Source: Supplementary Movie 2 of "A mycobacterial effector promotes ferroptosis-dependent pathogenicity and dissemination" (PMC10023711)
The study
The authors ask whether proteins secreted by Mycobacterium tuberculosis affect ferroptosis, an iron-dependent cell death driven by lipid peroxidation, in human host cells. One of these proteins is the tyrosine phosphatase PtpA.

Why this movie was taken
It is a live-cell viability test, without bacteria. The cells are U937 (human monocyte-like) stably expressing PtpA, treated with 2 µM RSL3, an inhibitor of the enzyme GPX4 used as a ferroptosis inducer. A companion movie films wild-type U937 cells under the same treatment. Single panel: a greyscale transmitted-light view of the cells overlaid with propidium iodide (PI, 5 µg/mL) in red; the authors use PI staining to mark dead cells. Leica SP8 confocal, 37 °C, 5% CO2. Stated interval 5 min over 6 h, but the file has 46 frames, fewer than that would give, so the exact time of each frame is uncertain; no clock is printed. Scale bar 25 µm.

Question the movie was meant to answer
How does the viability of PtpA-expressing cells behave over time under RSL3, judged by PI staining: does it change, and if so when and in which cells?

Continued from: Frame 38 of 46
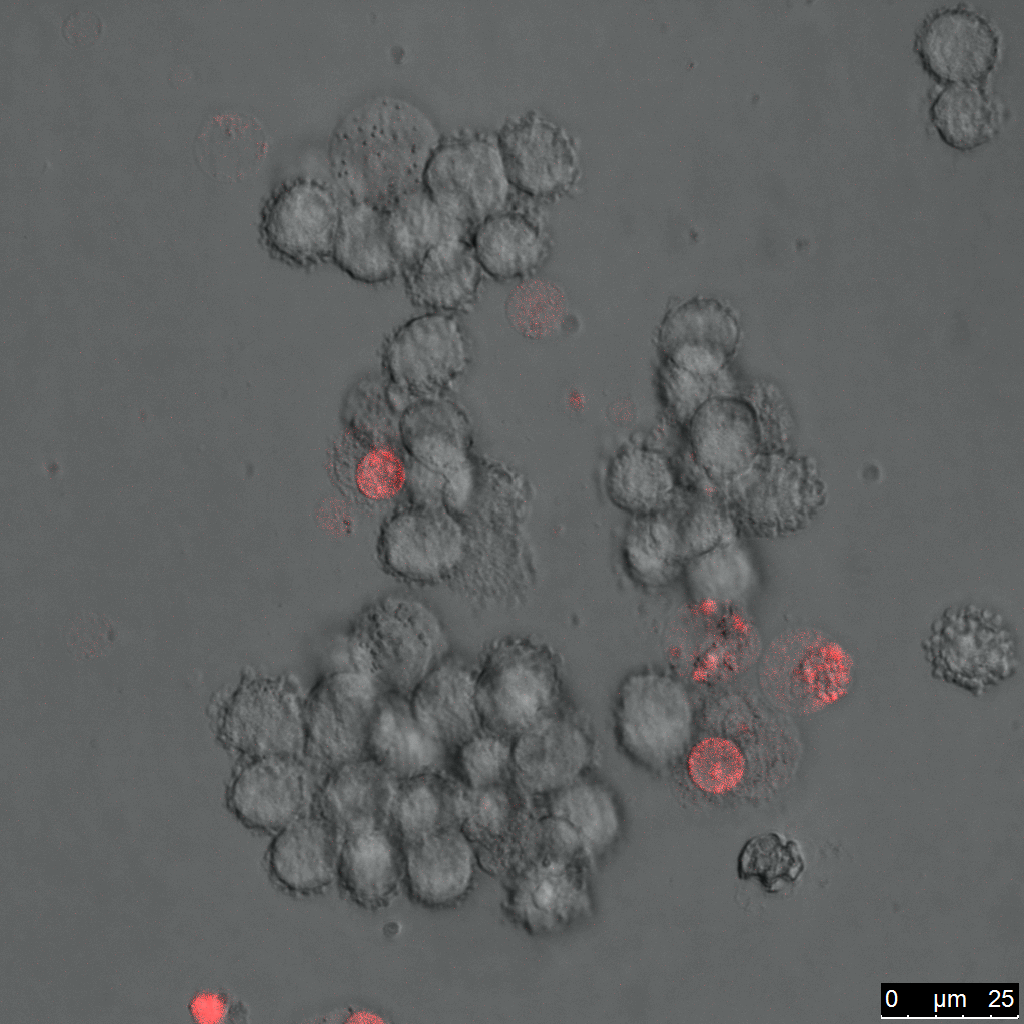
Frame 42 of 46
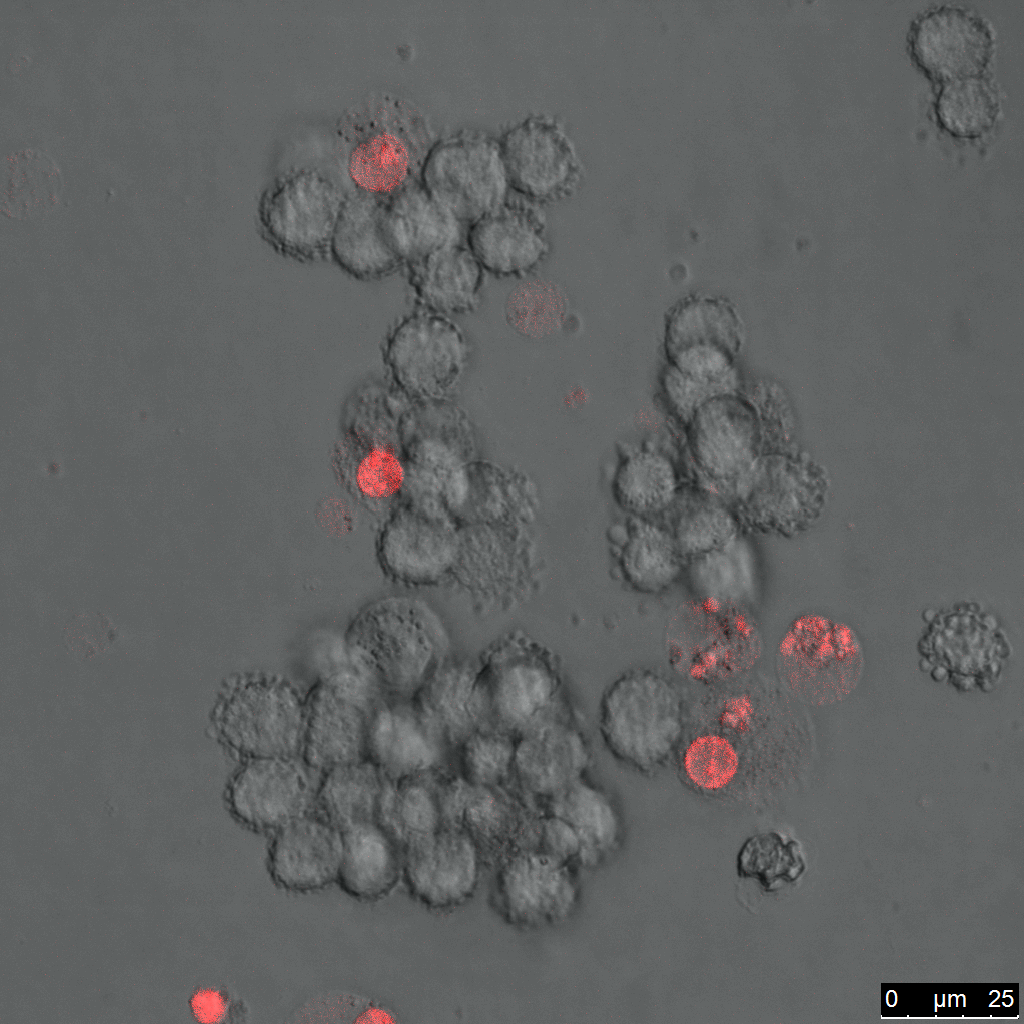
The upper cluster's granular PtpA-expressing cell now completes its lysis, as suspected. Its nucleus is already faintly stained at frame 39, while the cell is still fully ballooned, and PI then climbs steeply through 42 as the balloon's outline fades and dark granules persist above the nucleus. This third case repeats the order of swelling and paling before nuclear PI. The nucleus is again round and unfragmented, about 10–11 µm across.

At the lower edge, the partly visible body resolves into a pale, granular balloon with a bright rounded nucleus to one side, the same pattern as the other late deaths. Its PI climbs as it edges into view, so its lysis probably falls close to theirs, though drift blurs the timing.

In the cell below the vacuolated one, the pale cytoplasm spreads further, and the original PI dot becomes a larger, brighter patch from frame 39. It may be engulfed debris that dye can now reach through the failed membrane. Its nucleus, and the middle cluster's stained one, shrink slightly as they brighten, probably by condensing after lysis.

The isolated cell and one in the right-hand cluster form rounder blebs by frame 42, without PI. The largest cluster's granular top cell resembles the one that just lysed, but still excludes dye, as do most neighbours.

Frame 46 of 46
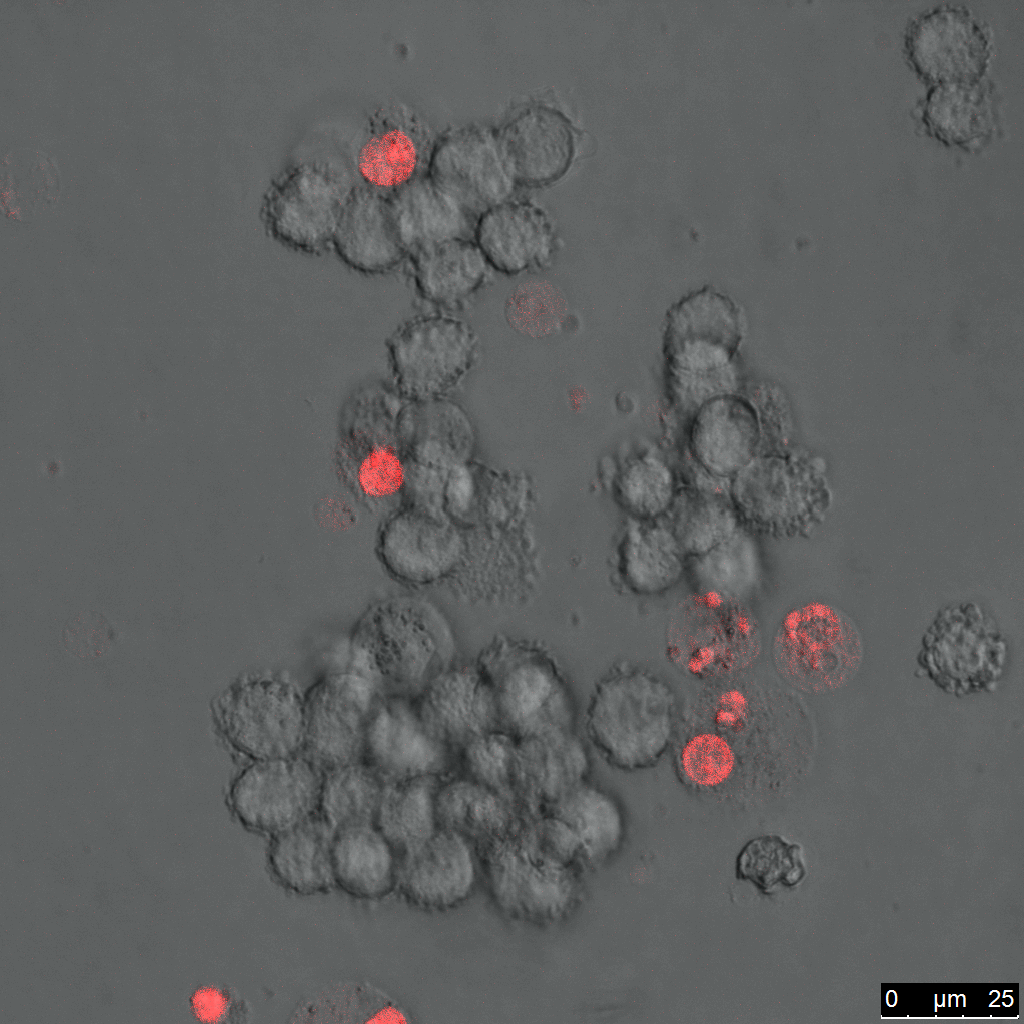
No further nucleus starts taking up PI, so the movie ends with membrane failure still selective among the PtpA-expressing cells. Other cells may be on the same path: the upper cluster's outermost right-hand cell loses its knobs by frame 44 and stays pale and smooth-rimmed, and the largest cluster's granular top cell, which has enlarged gradually since early in the movie, is now a smoother balloon about 19 µm across. Both still exclude PI, as expected if swelling precedes dye entry, though neither is committed on this evidence. The rounder blebs on the isolated cell and in the right-hand cluster subside, again showing that blebbing is reversible.

The dead cells keep their stained nuclei, including the one cut off by the lower edge, while the pale neighbour's contents spread through its balloon, probably as the corpse rolls.

Overall, five cells followed from PI exclusion became clearly stained: two early with patchy PI, and three with whole nuclei that began staining only at frames 36–39. The lower-edge cell probably makes a fourth late death, and the upper ghost took up only diffuse PI. Most cells, including the shrunken one, remain PI-negative. Attributing these deaths to ferroptosis needs a rescue such as ferrostatin-1, and PtpA's effect needs replicated comparison with wild-type cells.

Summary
GPX4 keeps U937 membranes intact by detoxifying lipid hydroperoxides. With RSL3 blocking it, peroxidation can build up until the plasma membrane fails and PI reaches nucleic acids. The PtpA-expressing cells failed singly, at scattered places. Nearly all excluded PI through frame 11, apart from remnants, a ghost that took up diffuse PI from about frame 7, and a corpse that drifted in already stained. Two cells with abnormal morphology when first seen then leaked: the vacuolated cell swelled by frame 17, and both it and its pale neighbour gained patchy PI through frame 29 and beyond. Three clustered or paired cells paled or ballooned, then began staining across round, unfragmented nuclei at frames 36–39. That is about 2.9–3.2 h at the stated 5 min interval, or 4.7–5.1 h if 46 frames span 6 h. A fourth, cut off by the lower edge, probably lysed in the same period. No other nucleus stained by frame 46. Most cells kept their barrier and kept moving or reshaping, with reversible blebs, though two swollen cells may have been close to failing.

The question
Viability declines, but late and in a minority of cells. Of roughly 50 cells (overlap makes the count uncertain), five followed from PI exclusion became clearly stained. Two, already abnormal, stained gradually from about frame 12 onward. Three stained decisively: in the middle cluster and below the vacuolated cell (frames 36–38), and in the upper cluster (frames 39–42); the lower-edge cell is a probable sixth. Frame 46 shows most others still PI-negative. In the companion wild-type movie under the same RSL3, a few PI-positive corpses are present or drift through, but no cell followed gains a stained nucleus. The difference is in the direction of greater death with PtpA, but it rests on one field each and a handful of deaths. PI also misses injured cells that are not yet leaky, and neither movie shows that the deaths were ferroptotic or caused by PtpA.

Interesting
First, swelling or paling preceded nuclear PI in all three fully visible late deaths, by about four frames in one and more than ten in the other two. Small pores may admit water and ions before much dye enters; in RSL3-treated mouse fibroblasts, nanometre-sized pores and protection by large osmolytes support this (PMC8167089). I am fairly confident of the order, less of the cause. Osmoprotectants of graded size, with calcium and lipid-peroxidation reporters, would test it here.

Second, death did not spread between touching cells, yet the three late nuclei began staining within about four frames of one another, 57–124 µm apart. Elsewhere ferroptosis can travel as waves (PMC11639682), but direct GPX4 inhibitors generally do not produce long-range spread (PMC13440254). Cells may instead run down their defences on a similar clock from drug addition, with differing iron or antioxidant reserves deciding which fail first. Confidence is moderate to low, since deaths were few. Longer, wider imaging with a peroxidation sensor, with and without ferrostatin-1, would test it.

Third, early deaths gave patchy PI and late ones whole stained nuclei, while the shrunken cell never stained. The cells may have died by different routes, as mixed apoptotic and necrotic deaths are reported under GPX4 inhibitors (PMC13440254), or the early two may have been dying before RSL3. Confidence is low. Untreated controls, a caspase reporter, a nuclear label and ferrostatin-1 could separate these.

